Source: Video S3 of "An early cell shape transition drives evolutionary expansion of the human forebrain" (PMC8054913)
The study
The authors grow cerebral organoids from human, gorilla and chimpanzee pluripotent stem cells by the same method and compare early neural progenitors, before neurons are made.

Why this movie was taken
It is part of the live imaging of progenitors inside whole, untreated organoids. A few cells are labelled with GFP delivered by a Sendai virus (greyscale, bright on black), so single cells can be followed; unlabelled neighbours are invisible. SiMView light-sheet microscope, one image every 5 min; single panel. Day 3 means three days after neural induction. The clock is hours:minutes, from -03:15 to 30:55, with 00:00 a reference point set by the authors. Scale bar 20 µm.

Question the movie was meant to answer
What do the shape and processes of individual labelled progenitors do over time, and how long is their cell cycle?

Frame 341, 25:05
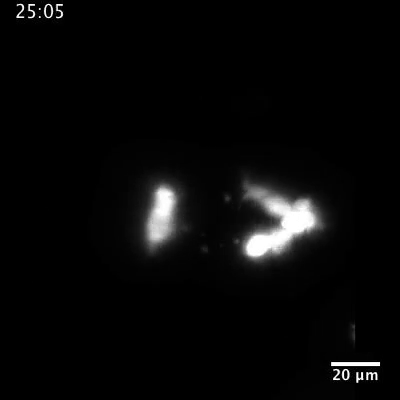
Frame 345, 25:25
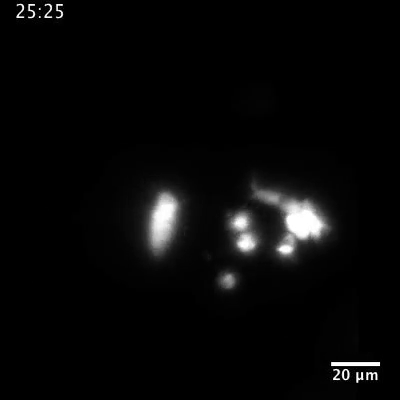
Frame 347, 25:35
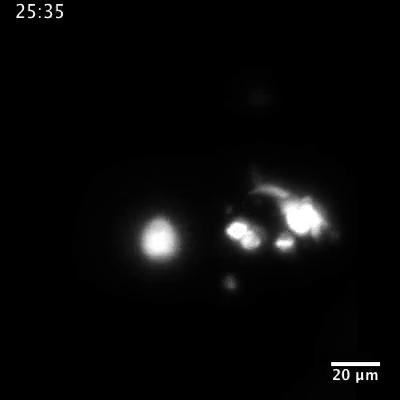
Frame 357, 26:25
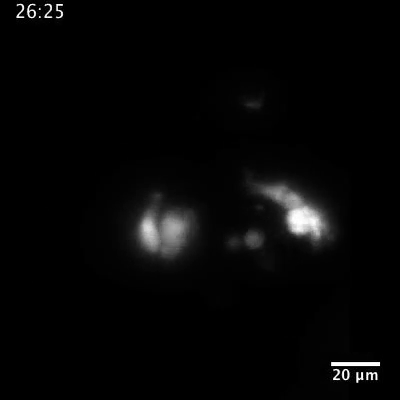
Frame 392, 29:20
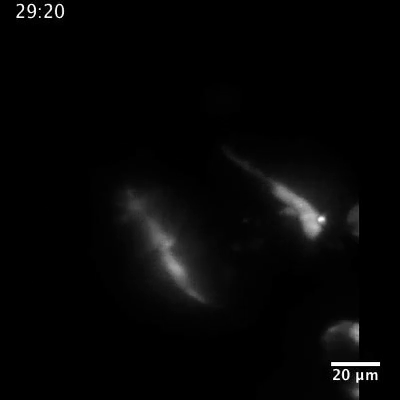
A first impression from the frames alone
A faint spot keeps station beyond the surviving cell's process tip and may be its hidden end-foot. Seen: from about 25:00 a very dim spot, not mentioned in the notes, lies roughly 20 to 30 µm beyond the visible process tip. By eye, tip and spot shift together by about 10 to 13 µm between 25:35 and 30:55, while the cell's base and the first daughter's lineage do not make the same shift. Inference: the process may continue as a thread too thin or too deep to see and end in an enlarged foot, giving a cell near 70 µm long rather than about 50 µm. That would affect both the shape measurement and the polarity reading. A separate out-of-focus cell or local tissue flow could also explain it.

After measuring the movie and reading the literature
Faint spot: real, but not shown a foot
In one movie a dim spot really does sit beyond a progenitor's process tip, but the gap shrinks from 26 to 18 µm, no linking thread is detected, and a second lineage's upper end drifts the same way, so the idea that it is the process's hidden foot is not supported, though the raw volume would be needed to say what it is.

The test that would decide this, tracing depth and continuity in the raw volume, cannot be run here. What follows rests on one spot and one process tip in one movie.

Neural progenitors span the wall from lumen to outer surface, so a foot hidden beyond the visible tip would make this cell longer than it looks. The first reader proposed that a faint spot is that foot.

The spot is real. The area is nearly black through most of the movie, a halo appears near 24:30, and a compact core forms by 25:35.

It does not keep station. The gap to the tip shrinks from about 26 to 18.5 µm: both move left by 12-14 µm, but the tip also rises 7.5 µm while the spot rises 0.7. Nor is the left lineage a clean contrast. Its body moves away, but its upper end drifts left by 10.7 µm, following the spot sideways as closely (r=0.95) as the tip does (0.92). Vertically it does not follow. Detrended tests disagree: some favour the tip, others do not. Shared local movement is the simpler reading, but its cause is untested.

Aligned averaging found no linking ridge, at most 0.3 grey level over the flanks, against 1.6-2.3 for a real filament in the same movie. An out-of-plane thread remains possible.

The spot broadens as it dims, from about 4 to 6 and then 11 µm, while artificially fading three sharp frames leaves it near 3.4-5.7 µm. That suggests movement through focus. It does not tell a separate cell from an out-of-plane foot, and 3 of 18 dim frames stay small. The spot also follows overall brightness (rho 0.54). In the day-4 gorilla movie one similar core with halo becomes a clear body within a few frames; in the day-3 human movie another joins a dim body of uncertain owner. Isolated dim blobs are common in the series, so isolation says little about ownership.

The best reading, inferred, is part of a separate labelled cell at another depth, about 55%; end-foot about 27%, debris about 13%.

The paper does not report the spot, and its Figure 3F crops do not show it. Dotted-looking thin fibres and growth-cone regrowth are already known (PMC5290330). No revision of cell length or polarity is justified, and the lead is of low value.

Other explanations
A. Hidden end-foot or varicosity of this cell (about 27%). FOR: on the basal side beyond the tip; shared sideways motion; y coupling to the tip survives control for the other objects (partial r=0.60, p=0.0002, not corrected for autocorrelation; x 0.31, p=0.07); detrended r=0.50 and 0.67; defocus is expected for an out-of-plane foot. AGAINST: gap closes; another lineage's upper end shares the x shift; no thread detected; spot brightness is negatively related to tip brightness (rho -0.40), which a tilted process leaving the plane could also give.
B. Debris or bleb from the nearby dying cell (about 13%). FOR: core sharpens at 25:35, during fragmentation (25:05-25:35); debris cores are similar (4.4-6.9 µm). AGAINST: the halo is there by about 24:30, earlier than visible fragmentation, and the spot is far above the debris. Earlier debris is not excluded.
C. Optical ghost or compression artefact (about 5%). AGAINST: changes shape, independent of the image border (step r=0.04), persists with interruptions for over 5 h.
D. Registration drift alone: rejected as sole cause; border +4.0 µm while spot and tip moved -12 to -14 µm.

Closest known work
Nearest paper opened: PMC5290330 (Subramanian 2017; passages read). Human neuroepithelial cells retract the basal process at mitosis and regrow it with growth cones; mitotic radial glia keep a fibre almost invisible except for varicosities. Same: a process can look like separate dots. Different: those fibres were followed in 3D and at mitosis; here a non-mitotic cell, no thread, gap closing. Left as new: nothing established; one unowned spot. PMC8054913 (source, opened): no spot reported. Abstract-level only: PMC9974137 and PMC9974232 (radial glial basal endfeet), PMC12390842 (light-sheet organoids).

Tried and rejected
First tip tracker jumped between thin tip and shaft; its separations and correlations were discarded. Detrended correlations change with window and polynomial order and favour the tip in a check but not consistently; not proof either way. Left lower-end tracker flips between debris and lineage. 'Absent in mmc6' withdrawn after a check. Similar-core debris becomes diffuse too (ratio 0.08 to 0.27), but neighbouring haloes contaminate that control. The mmc4 look-alike is ambiguous: its dot joins a dim body that may be another cell or the end of a cluster cell.

